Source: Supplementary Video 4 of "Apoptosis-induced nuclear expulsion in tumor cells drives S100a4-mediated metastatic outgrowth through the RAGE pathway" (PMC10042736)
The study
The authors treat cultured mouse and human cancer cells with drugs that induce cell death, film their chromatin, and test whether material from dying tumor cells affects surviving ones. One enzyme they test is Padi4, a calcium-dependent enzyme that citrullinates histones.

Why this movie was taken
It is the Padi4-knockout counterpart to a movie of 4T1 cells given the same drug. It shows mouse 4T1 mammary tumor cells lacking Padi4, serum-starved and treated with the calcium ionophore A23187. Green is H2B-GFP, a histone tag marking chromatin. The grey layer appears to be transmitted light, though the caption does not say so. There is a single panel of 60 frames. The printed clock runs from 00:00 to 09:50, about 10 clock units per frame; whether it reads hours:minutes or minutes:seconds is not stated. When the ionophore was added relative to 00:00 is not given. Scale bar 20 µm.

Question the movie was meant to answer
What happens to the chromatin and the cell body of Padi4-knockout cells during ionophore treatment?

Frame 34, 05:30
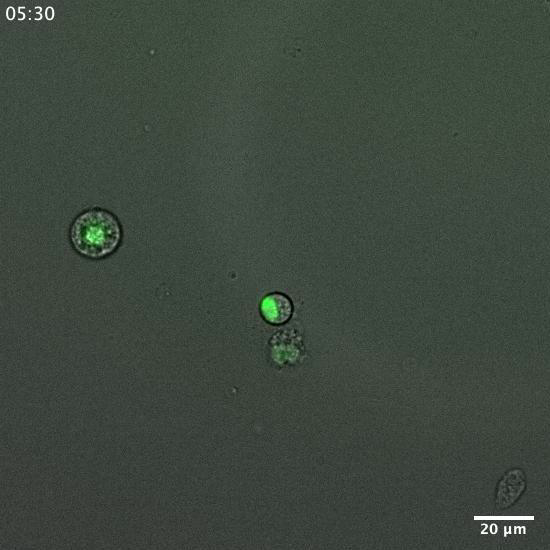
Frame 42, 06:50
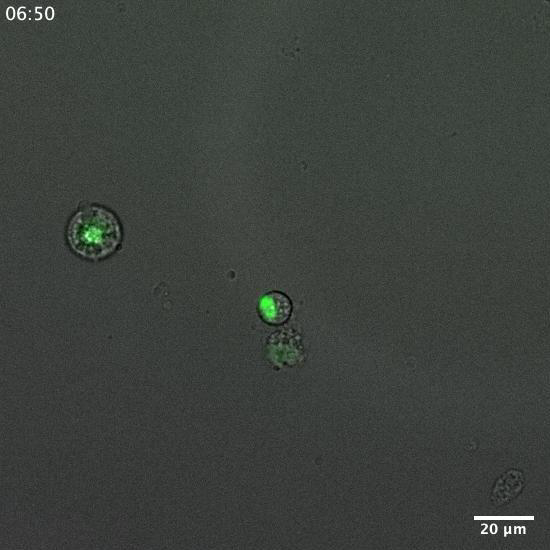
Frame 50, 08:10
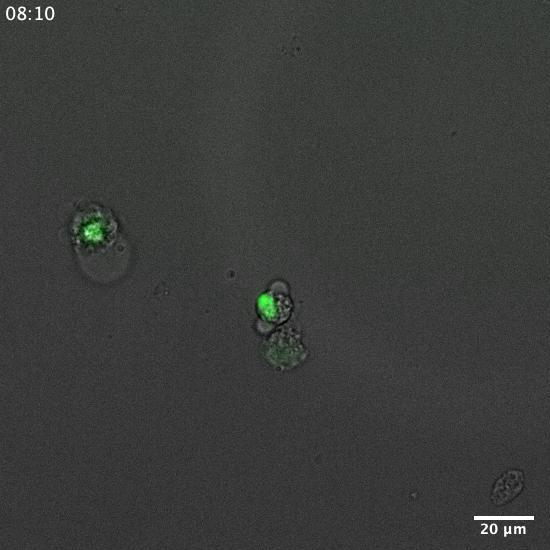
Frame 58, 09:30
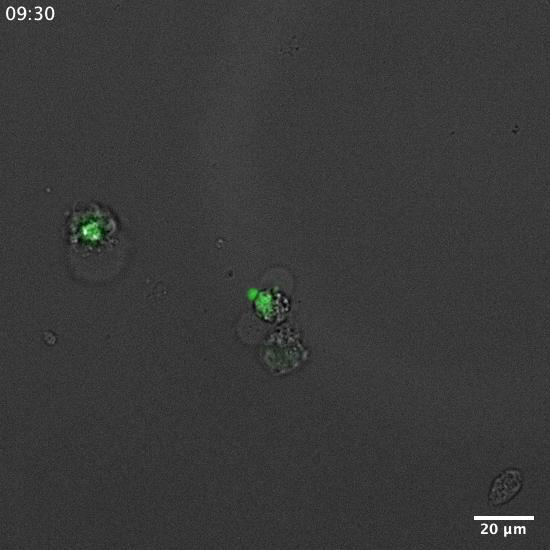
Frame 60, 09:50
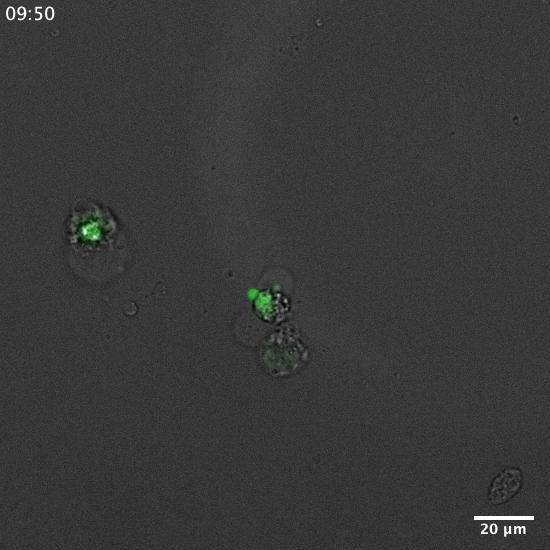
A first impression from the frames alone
A bounded parcel of H2B-GFP is extruded apart from both balloons. Seen: the chromatin edge becomes pointed at 08:40, a knob appears at 08:50, and a round parcel about 4 µm wide then persists, while the remaining nucleus becomes patchier and dimmer at its peak. It exits on the same general side as the 00:30 nuclear ball. Inference: a focal weak point in envelope and cortex may let nuclear content herniate under pressure, and could date from the early squeeze. It could be chromatin, or histone shed from DNA. Either way, limited nuclear export occurs without Padi4.

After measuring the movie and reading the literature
Dying Padi4-less cell pushes out nuclear parcel
In one of three dying tumor cells lacking Padi4 in this movie, a small round bud holding up to about a fifth of the cell's fluorescent histone appeared outside the cell outline after its surface ballooned.

Ionophore makes wild-type 4T1 cells let their chromatin spread as a soft green cloud. In the Padi4-knockout movie, three cells can be followed to the end. One of the three forms a bounded bud of histone-GFP. The left cell balloons and the lower cell lyses without one (supplied stills). What would settle the cause (lamin, DNA dye or DNase, membrane dye) was not imaged.

The upper cell blebs at 00:30, rounds up and sits for seven hours with a compact nucleus on its left. At 08:10 two clear balloons open, and in the same frames the nuclear edge starts leaning out. At 08:50 a small outlined bud stands there, apart from both balloons; one frame later it is green. Its signal rises from background to about 80 and holds for six frames, while a control spot stays below 5. Width is 3.2-3.7 um. It holds 13-24% of the cell's green, depending on how much nuclear edge is subtracted. There is no saturation in frames 51-60. A second fainter bead rises at the top from frame 57.

Not everything fits. Nuclear loss matches bud gain only over frames 53-55; later the nucleus keeps dimming while the bud stays flat, so over frames 53-60 the bud holds only about 40% of what the nucleus lost. The neighbour used as a bleaching control is noisy. CV falls, against 'patchier'. The green valley between bud and nucleus is incomplete, so full separation is not shown.

The best reading, about 60%, is focal herniation of nuclear material into a bleb as the cell lyses. Shed histone filling a bleb is the main rival; a pre-formed nuclear lobe, visible beside the exit site at frames 46-49, is another. The balloons are nearly un-green, against free cytosolic GFP. Pressure, a weak point in the envelope and an origin in the early squeeze are untested; sharing a hemisphere with the early nucleus is expected.

A weaker knob follows ballooning in one Raptinal-treated knockout cell, out of about nine ballooning cells in the crops I looked at. So it is uncommon. Other knockout cells show diffuse spreading.

The paper's text cites this movie for 'no nuclear expulsion', while its caption says 'diminishes'. Fig. 1k plots a nonzero knockout fraction, but knockout cells defined the negative class. No opened figure or text describes the bud. Bleb-coupled nuclear budding is already known (PMC3206950). What is left is a new setting seen clearly in one cell, and a caveat on an absolute 'no'.

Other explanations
(1) H2B-GFP shed from DNA, or a GFP breakdown product, filling a bleb: about 25%. For: smooth even fill; nucleus keeps dimming after the bud is full. Against: the two balloons stay nearly un-green (control disc below 5), so free cytosolic GFP is unlikely. DNA dye would decide.
(2) Apoptotic body carrying a pre-formed nuclear lobe or fragment: about 10%. For: a brighter upper-left lobe lies beside the exit site at f46-49, and the paper shows KO nuclear fragmentation (Fig. 1e). Against: no separate body before f50; gradual filling; about 7 h after the main blebbing.
(3) Overlying debris, pre-existing micronucleus or neighbour: about 2%. Against: grows in place, joined to the nucleus, matched early nuclear loss.
(4) Focus, drift or display artefact: about 2%. Against: stable f51-60, no saturation. The frame 1-2 jump (difference 46.7 against 4-5) and early drift do not touch these frames.
(5) Residual Padi4: about 1%. Against: no Padi4 or ionophore-induced CitH3 in KO clones (Extended Data Fig. 1d,e), though which clone was filmed is not stated.

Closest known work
PMC3206950 (opened in passages) is nearest: membrane blebbing coupled to extrusion of nuclear content through lamina breaks, giving lamin B1-negative, stalked buds inside large blebs, live in tumor cells, with serum or camptothecin. Same: bud at a focal site together with blebbing. Different: interphase COLO 320DM cells with DNA and lamin markers, blebbing not tied to apoptosis by the authors. Left as new: one late-lysing Padi4-KO ionophore cell, with the bud apart from the two large balloons.
PMC10042736 (source, opened in passages): residual KO expulsion counted, no bud described.
PMC12317086 (opened in passages): follow-up proteomics, Padi4 dependence restated; no KO bud in the passages read.
Search abstracts only, not opened: PMC5216131, PMC12401683, PMC9754625, PMC10657445 (secondary necrosis and NINJ1); PMC11883274, PMC11883270 (nuclear blebs as herniations); PMC5996068 (PAD4-independent NETs).

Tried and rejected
A check measurement cut off rows above 300, so its falling sums are invalid; replaced by a check. Crops in checks missed part of the upper cell; a check redone. My earlier view that remnant dimming is mostly transfer is withdrawn: it fits only f53-55. Left-cell bleaching control is too noisy to lean on. 'Patchier' not supported by CV. Free GFP in the balloons: not seen. Memory of an early exit site: not testable beyond hemisphere. A literature search for apoptotic nuclear disintegration gave no direct match. A full count of buds per ballooning KO cell in Video 5 was not made.

